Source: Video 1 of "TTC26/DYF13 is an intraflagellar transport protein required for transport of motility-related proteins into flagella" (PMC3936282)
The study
The authors examine what the protein TTC26/DYF13 does in cilia and flagella, using mouse cells, zebrafish embryos and the alga Chlamydomonas. In zebrafish they inject morpholinos to reduce ttc26 and compare these embryos with control-injected ones.

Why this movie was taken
It is the control for a test of fluid movement in Kupffer's vesicle (KV), a ciliated organ of the embryo involved in left-right asymmetry. A live embryo at the 8-10-somite stage, injected with a negative control morpholino (frames labelled "Control"), is seen in dorsal view. Red fluorescent beads, 0.5 µm across, were microinjected into the KV lumen; they appear as bright spots on black, and neither cells nor cilia are labelled. Single panel, widefield fluorescence, 40x objective. Images were taken at 5 frames per second (0.2 s apart) for 1 min; playback at 20 frames per second is 4x real speed. There is no scale bar or printed clock, and the KV boundary is not marked.

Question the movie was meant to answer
How, if at all, do the beads in the KV of a control embryo move over one minute?

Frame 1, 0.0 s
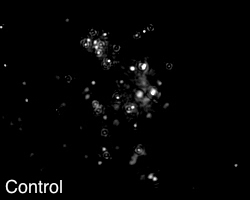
Kupffer's vesicle is a small, fluid-filled sac near the tail end of the zebrafish notochord. From other work, cilia project into the lumen from the epithelium that lines it; most are motile and rotate, while around a fifth are immotile [PMC4980428]. The cilia are tilted, and more of them sit in the anterior dorsal part, so together they drive a net circulation, usually counterclockwise in dorsal view. Cells around the vesicle respond to this flow and bias left-right gene expression, including repression of dand5 on the left. Cilia are built by intraflagellar transport, so reducing a ciliary protein such as TTC26 could weaken the flow. This control morpholino should leave the system intact and provide the baseline.

The cilia are unseen, so the 0.5 µm beads must report their work: flow should carry beads along shared, curved paths, whereas Brownian motion alone would only make them jitter. The lumen has been loaded, probably around the dense central group of beads. Sharp spots beside ringed or hazy ones show beads at several depths, consistent with a three-dimensional cavity. The tight cluster to one side and the scattered outlying beads may be stuck or outside the lumen. One frame cannot reveal whether the fluid is moving; beads that hold position later will mark the non-flowing background.

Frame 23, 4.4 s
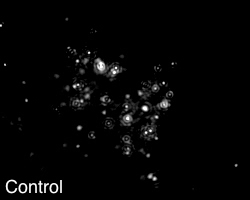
The lumen fluid is circulating, so the unseen cilia are evidently working. Beads share a counterclockwise route: a bright pair rises, crosses the far side and turns down the opposite flank, while the neighbouring cluster disperses and descends along that flank. Across the lumen, other beads travel up the opposite side. Brownian jitter would not give neighbours a common heading or opposite sides opposite directions, and embryo drift is excluded because the outlying beads and the lower pair barely move.

The side cluster I suspected of being stuck is therefore inside the lumen. The bright pair covers only part of a circuit in 4.4 s, and some central beads move less, as expected near the axis of a vortex. Beads blur into rings and sharpen again, so they probably change depth as they circulate. The direction matches the usual dorsal-view pattern, in which tilted rotating cilia probably sum their individual strokes into one net flow.

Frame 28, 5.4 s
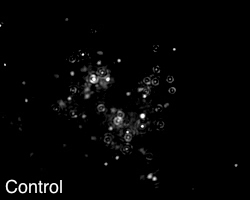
The cilia keep the lumen fluid turning counterclockwise without pause, and one second is enough to see that the flow is uneven. On the ascending flank, two beads near the bottom of the circuit swing outward and then climb, covering about twice the distance of the bright pair, which continues down the opposite flank. Beads at the bottom cross toward the ascending side, closing the loop. Between them, the bright central bead and its neighbours drift slowly the other way, while two beads just below them hardly shift. This fits one vortex whose axis lies off-centre, toward the still lower pair, and it refines my earlier "central" axis.

One bright clump on the ascending flank separates into two beads that climb at different speeds, so they probably lie at different depths or distances from the cilia. In other work, denser anterior dorsal cilia make flow locally stronger; without marked anatomy, I cannot assign the fast flank to them.

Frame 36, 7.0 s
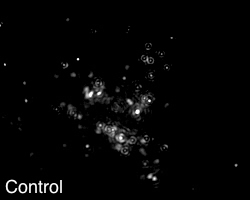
The cilia keep driving the same counterclockwise vortex, and beads are now passing through both of its turns. On the fast flank, an outer group climbs together, and its leading bead curves over the far side, covering about five times the distance of a bright bead nearer the middle, which creeps upward and inward. Across the lumen, the bright pair keeps descending. The bright central bead, which I described as drifting slowly, also descends and then turns toward the ascending side.

That turn sharpens my earlier estimate: the axis probably lies between this bead and the slow bright one facing it, still displaced from the vesicle's middle toward the base and the still lower pair. Speed rising with distance from the axis fits a rotating fluid, though differences in depth may contribute.

At this scale viscosity overwhelms inertia, so flow would stop almost at once without ciliary work; sustained motion therefore implies continued beating. The outlying beads and the pair below the vortex stay put, again excluding embryo movement.

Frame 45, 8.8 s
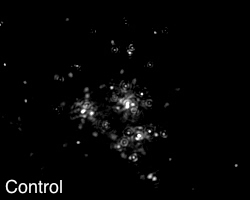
The cilia still drive one counterclockwise vortex, and three bright bead groups now outline its inner path. The bright pair descends. The bright central bead, whose turn I noted earlier, crosses the base toward the ascending side, and the slow bead facing it climbs and bends inward. They circle the sparse area between them, which supports placing the axis there.

The outer group crosses the far side, but beads ahead of it at the top of the descending flank only creep. At the base, a bead on the outer edge sweeps across about six times faster than the bright pair. Speed therefore does not simply rise with distance from the axis, as I suggested. Flow probably also depends on each bead's depth, its distance from the wall and the local density of cilia; viscous drag slows fluid near the wall between cilia.

The outlying beads and the pair below the vortex remain fixed, so these speed differences belong to the fluid.

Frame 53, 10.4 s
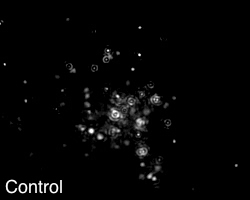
The cilia keep the same counterclockwise circulation going, and each inner bead group advances to its next leg: the bright pair turns from descent toward the base, the central bead climbs, and the slow bead crosses over and begins descending. Because this last bead enters the sparse area where I put the axis, the centre more likely lies between it and the climbing central bead, unless it shifts with depth. Its broadening rings suggest that it is changing depth.

Outer fluid still moves faster in places. A bead crosses the whole base about three times faster than the bright pair, others climb the ascending flank, and the outer group rounds the far side and starts down. Beads ahead of that group still creep.

Two beads beside the descending flank stay still while the pair passes, so they are probably stuck to the lining or lie outside the flowing layer. With the fixed outlying beads, they confirm that fluid, not tissue, is moving.

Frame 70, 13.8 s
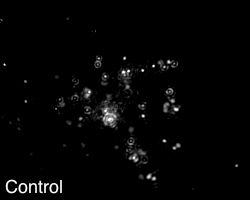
The cilia keep the counterclockwise vortex running, and an inner bead now nearly closes a loop. The central bead, turning out of its descent at about 7 s, climbs, crosses among other beads and begins to descend again, about four-fifths of a turn, so one inner circuit probably takes about 8 s, if I have kept its identity in that crowd. The slow bead moves down the descending side toward the base ahead of it. Both curve around the gap between them, supporting an axis there.

The bright pair shows the flow's unevenness best. Along the base its beads gain speed, and the brightest probably swings onto the outer ascending flank at more than twice its earlier pace. The same bead changing speed points to local differences in flow, probably from ciliary density or depth, rather than to bead differences. Outer beads follow in file up that flank and over the far side.

The outlying beads, the lowest pair and hazy spots beside the descending flank hold position, so the tissue is still steady.

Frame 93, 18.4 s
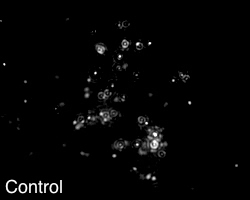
The cilia keep the counterclockwise vortex going, but neighbouring beads now follow different streams. On the outer ascending flank, a bright bead, probably the one that sped up earlier, climbs fast, rounds the far side and starts down. Another from the bottom group crosses the base quickly, then slows and bends inward. The bright central group descends, crosses the base and catches up with it. This group last crossed the base near 8.8 s and does so again around 16-17 s, which again gives an inner circuit of about 8 s, if its identity holds.

The upper inner beads drift toward the descending side, so both streams curve around a clear area that probably surrounds the axis. The outermost beads at the far side merely creep, possibly slowed by drag near the wall.

The outlying beads, lowest pair and hazy spots beside the descending flank stay fixed, again excluding tissue drift.

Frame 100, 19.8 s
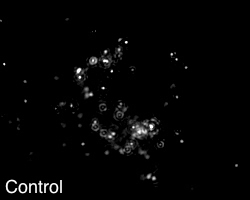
The cilia keep driving the counterclockwise vortex, and in 1.4 s beads extend along all its legs. On the far side, two bright ringed beads turn onto the descending flank in file. They move well through a region where I had seen only creeping beads, and the leader catches up with one moving only about half as fast. Slow flow is therefore not a fixed property of that place; depth probably matters.

The same contrast appears where the base meets the ascending flank: a sharp bead sweeps past a ringed, out-of-focus one that barely advances and then bends inward. A bead climbing the outer flank slows as it rises, so the drive is probably stronger lower down.

The descending inner group stretches along its path toward the base, while the bright group opposite climbs and turns inward. They circle a small gap nearer the base than the vesicle's middle, supporting an off-centre axis. Outlying beads and the lowest pair stay fixed.

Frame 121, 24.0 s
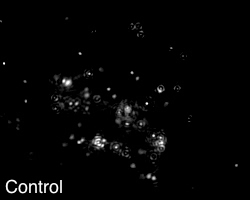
The cilia keep the counterclockwise vortex turning, and the inner beads give a third timing of its circuit. The leading part of the bright group that had climbed and turned inward crosses above the small gap, descends and reaches the descending end of the base. It was last at that point at about 15.4 s, so its return at 24 s gives a circuit of about 8-9 s, if I have kept its identity. A dimmer, out-of-focus part of the group probably lags behind nearer the middle, so beads that travelled together are separating, as expected where flow speed varies.

On the outer route, three beads climb the ascending flank and round the far side several times faster than the bright clump creeping down the descending flank. They go from sharp to ringed as they turn, so they probably change depth. They keep up their pace as they rise, so the slowing I saw on this flank depends on the path taken. The lowest pair and outlying beads stay fixed.

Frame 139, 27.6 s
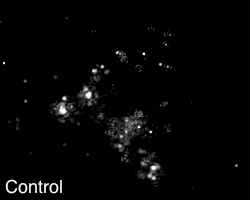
The cilia still drive the counterclockwise vortex, but beads do not keep to closed tracks within it. The bright group that had reached the descending end of the base first sinks slowly toward the outer edge. Its brightest part then probably sweeps across the base about three times faster, most of it within half a second, and nearly stops beside the lowest fixed pair. A bead can pass between fast and slow fluid this abruptly if it nears the wall, where drag is high, or if it moves along the viewing axis. This detour means my 8 s circuit describes a path, not a period all beads share.

Meanwhile, the central group crosses over the inner region and begins descending, with a file of beads from the ascending side behind it. Beads from that side and the base now crowd the former small gap, so an empty space marks the axis only roughly.

Outer beads still climb and round the far side, while the outlying spots stay fixed.

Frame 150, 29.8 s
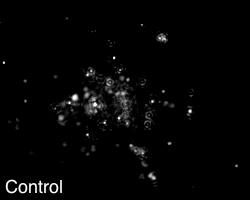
The cilia keep the counterclockwise vortex going, but the fluid now appears to move differently at different depths. Near the far side, ringed beads follow the usual route toward the descending flank, while an overlapping hazy group drifts inward, back toward the ascending side. Their opposite headings and different focus suggest that they occupy different layers, perhaps part of a three-dimensional return flow, so "one vortex" was too simple.

The bright bead group that paused beside the lowest fixed pair was not caught there: it shoots up the ascending flank for about a second, then slows roughly fivefold. It probably slipped out of slow fluid near the wall, through a fast stream and into another slow region. Beads behind it cross the base.

The descending-flank group disperses along its path, while the inner crowd climbs and the bright central group hesitates, then descends, as expected on opposite sides of an axis between them. Outlying spots and the lowest pair stay fixed, again excluding tissue drift.

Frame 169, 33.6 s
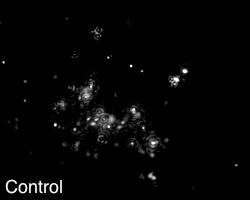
The cilia maintain the counterclockwise circulation, and two neighbouring bead groups on the descending flank now show how flow sorts beads between streams. The bright central group descends, drops outward to the base, then crosses it about twice as fast, reaching the foot of the ascending flank in roughly 1.5 s. The other bright group turns inside it and crosses slowly. An earlier group also sped up along the base, so this fast stream is probably a lasting feature of the flow, perhaps close to effective cilia. The newcomer runs inside the earlier stopping place without stalling and becomes ringed as it slows, so distance from the wall or depth probably decides which beads are held up.

On the outer ascending flank, a bright cluster climbs for nearly 2 s, then creeps on at less than half that pace for about as long, while far-side beads cross rapidly before slowing at the top of the descending flank. Meanwhile the inner crowd crosses over and begins descending. The outlying spots and lowest pair remain fixed, so the tissue is steady.

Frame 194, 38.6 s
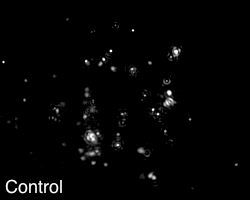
The cilia keep the counterclockwise circulation going, and fast and slow streams continue to separate neighbouring beads. The bright group that sped along the base climbs briefly, bends inward, mixes with other beads and crosses to descend opposite. If its identity holds, it is now back where it was at 31.4 s, a full inner circuit in about 7 s and a little quicker than the earlier ones.

The slow cluster on the outer ascending flank breaks up: several beads shoot over the far side while its brightest bead creeps upward. A newer clump sweeps from the base up that flank several times faster than this bead, whereas the inner crowd hovers for about 4 s before stretching down the descending flank. Different depths or distances from the wall probably explain the contrast.

By 37.8 s, beads ring a clear area nearer the base and ascending flank, still circling it at 38.6 s, so an inner axis probably lies there. Outlying spots and the lowest pair stay fixed.

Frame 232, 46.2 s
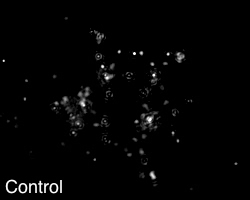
The cilia keep the counterclockwise circulation going, and a bright bead group now shows most of an outer half-circuit. It leaves the ascending flank, probably rounds the far side at a fairly even pace, then slows by nearly half as it descends opposite, covering this route in about 7.6 s. An inner crowd also crosses over and spreads down the descending flank, so different streams feed the same side.

The earlier descending crowd drops to the base and disperses. Its bright part probably crosses the base in about 1.4 s, then climbs and bends inward about four times more slowly. This repeats the fast base crossing seen before, strengthening the idea of a lasting fast stream, though its cilia remain unseen.

At the top of the ascending flank, the bright bead clump hovers throughout as others pass, and even sinks slightly, so it probably sits in slow fluid at another depth or near the wall. The hazy pair beside the descending flank, the lowest pair and the outlying spots stay essentially fixed.

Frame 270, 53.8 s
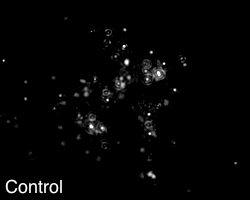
The cilia keep the counterclockwise circulation going, and neighbouring streams now cross the lumen in opposite directions. A bright group leaves the descending flank, runs along the base and climbs the ascending flank in about 6 s. Just inside it, the inner crowd from the ascending side drifts straight across and starts down the descending flank. The axis therefore probably lies between these streams, near the base, and a clear area is open there again at 53.8 s. The base group roughly doubles its pace toward the foot of the ascending flank, as earlier groups did, which again suggests a lasting fast stream there.

The clump that hovered at the top of the ascending flank is suddenly released at about 46.4 s, probably sweeps over the far side within about 2.5 s and then slows several-fold above the descending flank. This supports slow fluid rather than attachment as the cause of its pause. Its bright bead then turns back: in the last second it darts inward toward the ascending side instead of continuing down, so a second stream, probably at another depth, runs against the main route here. The hazy pair, lowest pair and outlying spots stay essentially fixed, so the tissue remains steady.

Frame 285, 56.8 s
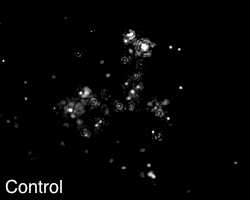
The cilia are still driving the counterclockwise circulation almost a minute into the recording, so this control vesicle shows sustained, directed flow. A ringed bead at the foot of the ascending flank gives a clear inner track: it rises, bends inward and is crossing toward the descending side after 3 s. Below it, beads run the opposite way along the base, probably several times faster than the bright clump curving slowly from the ascending flank onto the far side. The area between stays nearly empty, strengthening the case for an axis near the base.

The bright bead that had turned back near the far side swings up toward the ascending flank and rejoins the clump there by about 56 s, closing a tight counterclockwise loop of its own, so some beads recirculate near the far side instead of making the full circuit.

The inner crowd splits. Its leading beads join the descending flank, while others linger and form a loose chain below the ascending clump, as expected if neighbouring layers move at different speeds. A bright clump stays on the outer descending flank, probably in slower fluid. Outlying spots and the lowest pair remain fixed. This is the baseline for judging TTC26 loss; it cannot itself show what TTC26 does.

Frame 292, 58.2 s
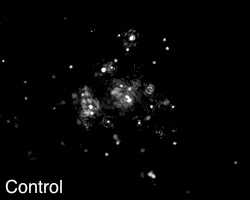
The cilia keep the counterclockwise circulation going to nearly the end of the minute. The ringed inner bead that was crossing toward the descending side now turns down toward the base, while beads beneath it run the other way. Both curve around the clear area, strengthening the case for an axis near the base. One of these base beads, which had been just above the lowest pair, swings outward and climbs the ascending flank.

At the far side, part of the ascending clump sweeps across, turns down and slows by about half, while the larger part creeps behind. Below it, blurred beads drift down and back toward the ascending side, joining the inner crowd there. As at 29.8 s, opposite headings at different focus suggest layered flow, perhaps a three-dimensional return.

The outer descending clump was only briefly slow: it now moves steadily inward and merges with its neighbours. The lowest pair and outlying spots stay fixed, so these movements belong to the fluid.

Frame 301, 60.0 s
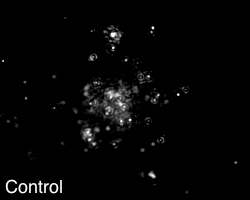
The cilia sustain the counterclockwise circulation through the end of the minute. The ringed inner bead drops from the descending side into the base, so since 53.8 s it has covered about three-quarters of a circuit in 6 s, in line with my estimate of about 8 s. The descending crowd's bright part sinks toward the base, leaving hazier beads behind. A base bead crosses in just over 1 s, then climbs about three times more slowly and becomes ringed, so it probably changes depth. Opposite, beads bend inward and partly fill the clear area, so that gap locates the axis only roughly.

An outer bead above the descending flank hovers, then moves back toward the far side as a ringed bead passes the other way, again suggesting layered flow. The remaining outlying spots and lowest pair stay fixed.

This control vesicle therefore shows persistent directional flow, uneven in speed and probably three-dimensional. Testing TTC26's role requires comparison with depleted embryos.

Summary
Motile cilia lining Kupffer's vesicle are known from other work to sum their tilted, rotating strokes into a net flow that helps set left-right asymmetry. Here the unseen cilia evidently work throughout the minute, because beads keep circulating in fluid where viscosity would stop motion almost at once without fresh drive. The cluster at the far side at 0.0 s is carried down one flank by 4.4 s, and beads cross the base, climb the opposite flank and round the far side in a counterclockwise circuit. Inner beads probably need about 7-9 s per turn (estimates from 7-24 s and 31-39 s, with a compatible part-circuit at 53.8-60.0 s), although identities in crowds are uncertain.

The flow is uneven. Groups speed up about two- to threefold along the base (27.6, 33.6, 46.2 and about 50-51 s), while one clump creeps up the outer ascending flank from about 31.5 s and hovers at its top from about 38 s until its release at about 46.4 s. Opposite headings at different focus (29.8 and 58.2 s), and a bead that turns back near the far side at about 53-56 s, suggest layers. Most outlying spots and the lowest pair shift by only about 3% of the lumen's width over the minute, so tissue drift is small.

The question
Beads in this control embryo circulate persistently counterclockwise as viewed, at uneven speeds, around an off-centre region nearer the base. The movie answers the question clearly for direction and persistence: 0.0-4.4 s establishes opposite motion on opposite flanks, 13.8-24.0 s shows near-complete inner circuits, and 53.8-60.0 s shows the flow lasting to the end. Shared headings rule out Brownian motion alone, and nearly fixed outlying spots rule out embryo drift.

It answers only partly for speed and path, because there is no scale bar, depth is unresolved and beads mix in crowds. It shows one embryo and no cilia, so TTC26's role requires comparison with depleted embryos.

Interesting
1. Bead groups repeatedly speed up along the base, and the axis is displaced toward it. In other work, anterior clustering of dorsal cilia both quickens the flow there and displaces the vortex centre toward the anterior [PMC4980428], so the base could be the anterior side, though the anatomy is unmarked. I am fairly sure of the faster stretch, but unsure of its cause. Imaging labelled cilia while tracking beads in three dimensions would test it, as would ablating cilia locally.

2. Beads at different focus move in opposite directions (29.8, 58.2 and 60.0 s), and one bright bead makes a tight loop near the far side (about 53-56 s). A three-dimensional return flow is possible; so is opposition from cilia on the floor, which in models drive a whirl against the roof cilia [PMC4980428]. Cells in the roof and floor could then experience different flow. I am moderately sure of the layering and unsure of its shape. Fast light-sheet tracking could map it.

3. Bead clumps pause for seconds and then leave, most clearly the one released at about 46.4 s, and some travel together for long stretches. Slow fluid near the wall could explain the pauses, but weak, reversible sticking to the lining or to lumen material remains possible. I am fairly sure of the pauses, not the mechanism. Non-adhesive coated beads, with wall distance measured, would separate these explanations.

